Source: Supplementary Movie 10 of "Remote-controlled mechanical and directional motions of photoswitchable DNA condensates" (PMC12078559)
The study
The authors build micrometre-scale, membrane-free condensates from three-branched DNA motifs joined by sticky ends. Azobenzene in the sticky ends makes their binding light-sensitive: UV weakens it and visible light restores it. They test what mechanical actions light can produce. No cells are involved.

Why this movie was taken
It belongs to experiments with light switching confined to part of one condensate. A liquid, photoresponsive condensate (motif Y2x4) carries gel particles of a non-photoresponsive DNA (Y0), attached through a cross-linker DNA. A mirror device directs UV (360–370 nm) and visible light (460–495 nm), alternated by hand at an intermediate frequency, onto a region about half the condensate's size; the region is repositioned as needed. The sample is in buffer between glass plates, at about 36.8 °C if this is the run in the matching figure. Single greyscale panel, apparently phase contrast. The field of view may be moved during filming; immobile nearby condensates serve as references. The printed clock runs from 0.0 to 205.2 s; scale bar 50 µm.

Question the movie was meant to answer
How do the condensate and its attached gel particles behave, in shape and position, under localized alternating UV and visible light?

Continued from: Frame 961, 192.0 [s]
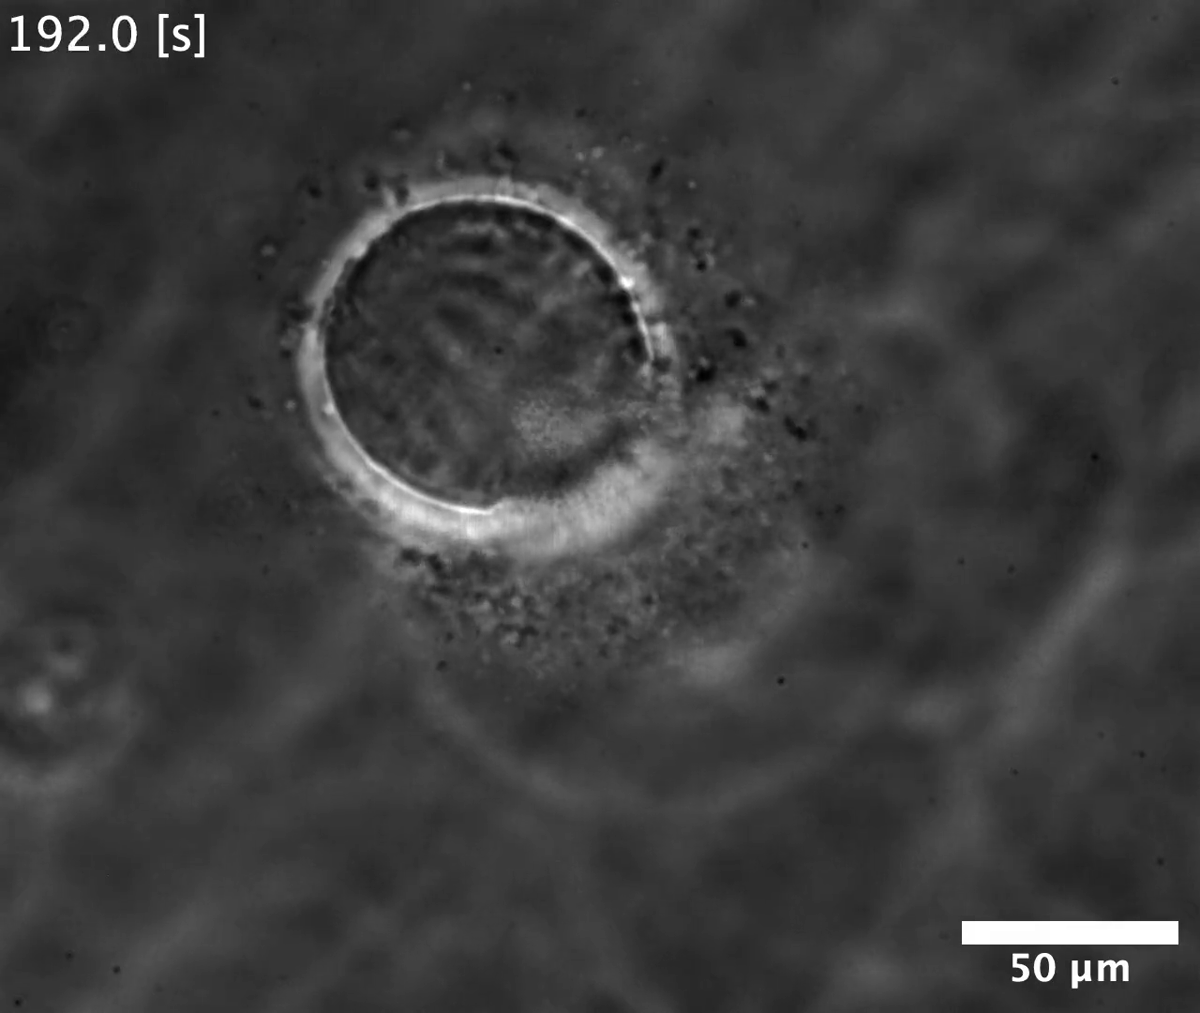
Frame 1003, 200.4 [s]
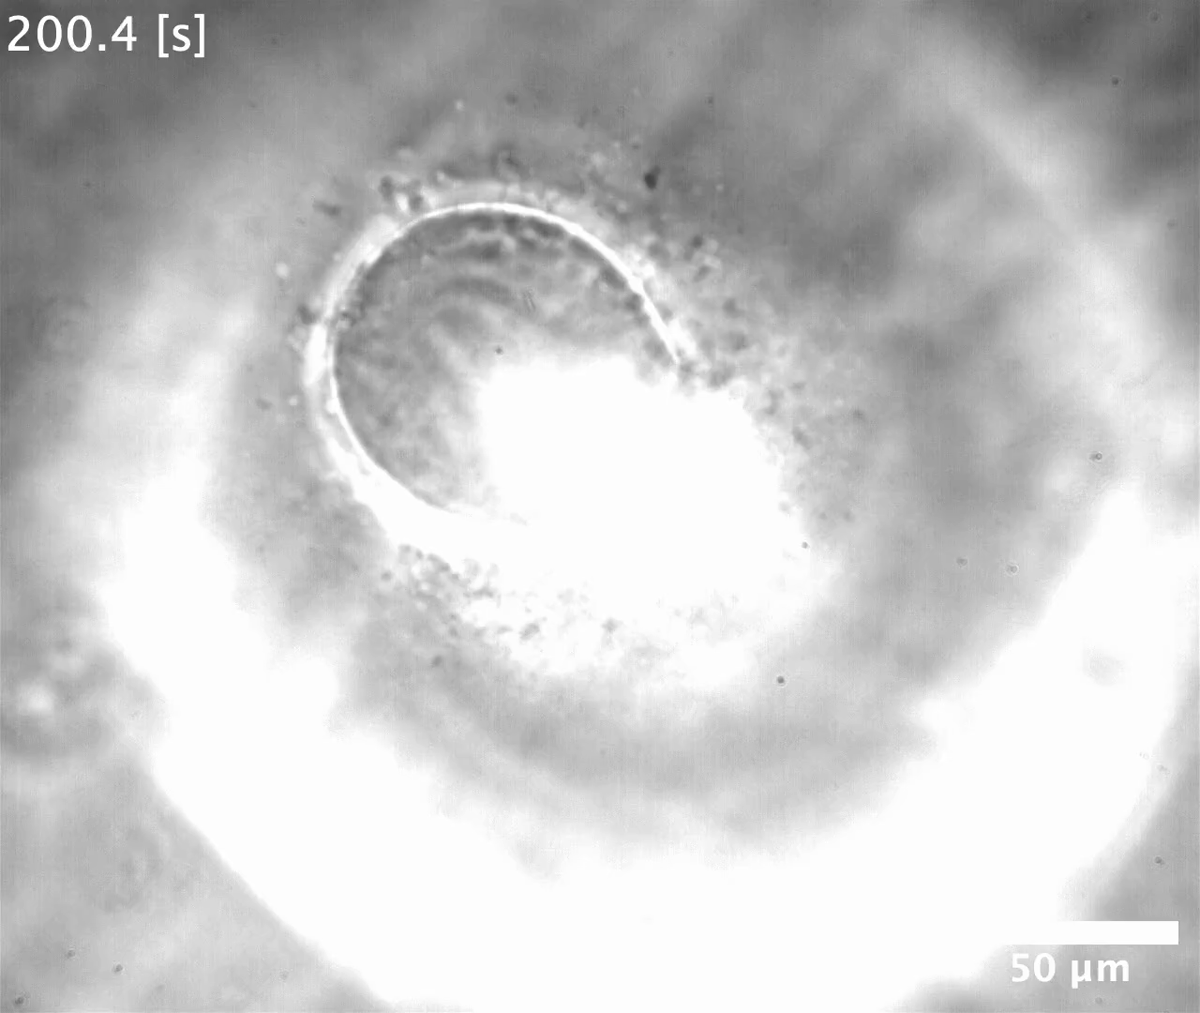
The droplet again moves forward as its patch dissolves, before any rebinding is triggered. The faint local glow of a likely UV pulse lasts from about 192.0 to 193.8 s. By 193.6 s the speckle and patch are smooth haze, both rim ends stand free and the upper one straightens outward, while many coarse grains farther out survive. Between 192 and 197 s the intact rim advances about 2–3 µm toward the switched side, together with the features inside it, while the aggregate stays put; it then holds to 199.2 s. This repeats the last UV phase, so the direction of the UV-phase motion has probably reversed from the early recoil.

A dark body again appears in the straight band across the open side, as it did last cycle. It moves outward about 10 µm by 199.2 s, quickly at first and then slowing, which fits outflow that fades as loosened motifs disperse. It reappears within a few micrometres of its earlier place, so it is probably the same body. Surviving repeated UV favours light-insensitive Y0 gel, though a resistant remnant remains possible.

At 200.4 s the bright exposure, probably visible light, covers the switched side. The trailing rim keeps its gain but has not clearly moved further, and the patch itself is hidden.

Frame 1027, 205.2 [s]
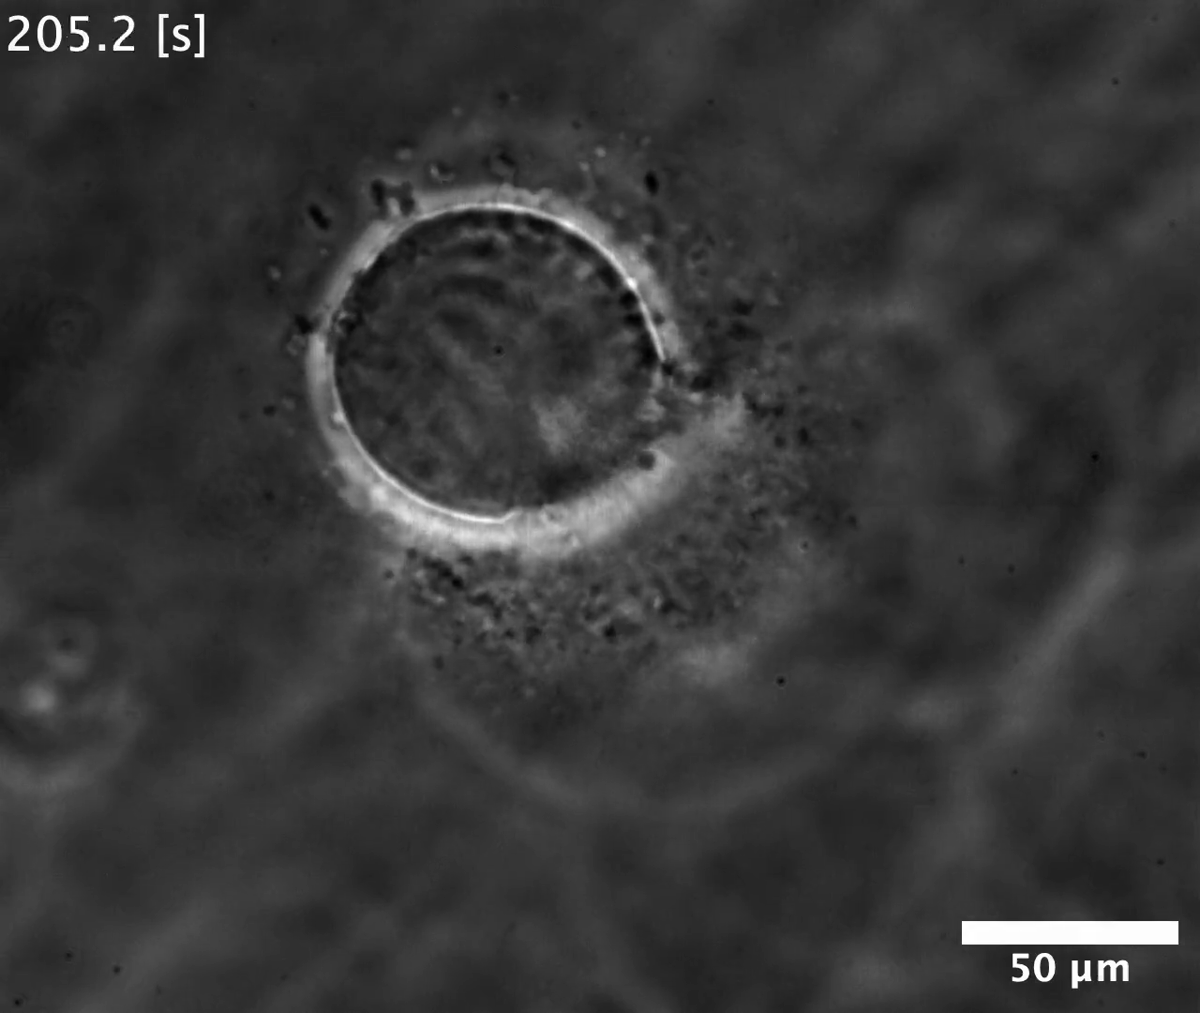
The liquid recondenses and closes up, but takes no further forward step before the movie ends. While the bright exposure, probably visible light, continues to 202.0 s, the upper cut end swings inward by about 4 µm. By 202.8 s the outline is nearly closed and grains crowd outside the gap, as expected if trans sticky ends rebind at many sites and pull that free edge in. The trailing rim keeps the 2–3 µm already gained by 200.4 s, relative to the aggregate.

From 202.8 to 205.2 s almost nothing moves, so the pull is spent within seconds. A kink at the lower end and a rough notch at the upper one show that the new edge has not yet fused smoothly with the old liquid.

A dark body sits at the new inner edge; if it is the one that drifted outward, recondensation has recaptured it. Dark bodies persist along and just outside the rim, but without a label gel cargo cannot be separated from stranded Y2x4 grains.

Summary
The liquid droplet is held together by reversible sticky-end bonds between Y2x4 motifs. Short UV pulses of about 2 s, seen as a faint local glow, probably switch their azobenzene to cis and disperse the lit side. The gap then stays open without UV until a bright exposure, probably visible light, restores trans, and motifs rebind there as a granular network. By 4.8 s one side had dissolved, and by 9.6 s it had recondensed. Repeated cycles then worked as a leaky ratchet: the droplet advanced towards the switched side during recondensation and slipped back about 1–5 µm while open (for example 4.8, 48.0, 64.0 and 82.4 s). Relative to the separate aggregate, it travelled roughly 20 µm by 44.8 s and 50 µm by 99.2 s, including its largest advance between 83.2 and 92.0 s. It then coasted and rested, with no sign of UV or visible pulses from about 91.6 to 156 s. Switching resumed at 156.8 s. The droplet first slipped back about 3 µm and recovered, then gained about 7 µm by the end, mostly in two steps while the patch was dissolving (174.4–178 and 192–197 s). The total is roughly 60–70 µm, blurred by refocusing. The outline ended nearly closed but rough.

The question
The movie answers partly. It shows clearly that localized switching opens and re-forms one side and carries the whole droplet towards it: compare 0.0, 44.8 and 99.2 s, with the aggregate as reference. This fits the authors' title for the movie, cargo transport by pull-swimming. The surviving rim stays smooth and curved for most of the run, while its cut ends hook inward on rebinding and straighten on dissolution. For the gel, 0.0 and 44.8 s show dark bodies, probably Y0, travelling with the liquid; they then shift from the trailing rim across the droplet towards the switched side (53.6 to 99.2 s), so the cargo is transported but not held in place. The notches on the trailing rim from about 93 s are not good evidence for cargo, because the authors' cargo-free droplet (Supplementary Movie 8) develops them too. After the refocus near 142 s, gel cannot be told from Y2x4 grains, except perhaps one small body that survives repeated UV. Light states are inferred from glow and glare, and the driving force is not identified.

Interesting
First, bodies inside or over the droplet moved about 24 µm while the rim moved about 13 µm (83.2–92.0 s). This could mean flow towards the rebinding patch, from network contraction or uneven interfacial tension. I am fairly sure of the difference, less of the cause. Tracer beads in confocal imaging, with and without cross-linker, would map it.

Second, the timing of motion changed. Early on, the droplet advanced after visible light and slipped back when open; in the last two cycles it stepped forward during and just after UV, with little travel on rebinding. A barrier of surrounding grains, weak coupling of the new network or a repositioned light patch could explain this. I am fairly sure of the change and unsure why. Identical automated pulses with fluorescent Y2x4 would separate these.

Third, streaks and comma-shaped features persisted through the rest (145.2 s), and several outlasted dissolution (165.6 s). They could be slow-relaxing DNA domains, stretched inclusions or gel; streaks in the cargo-free droplet favour the first. Separate Y0 and Y2x4 labels, with photobleaching recovery, would test this.

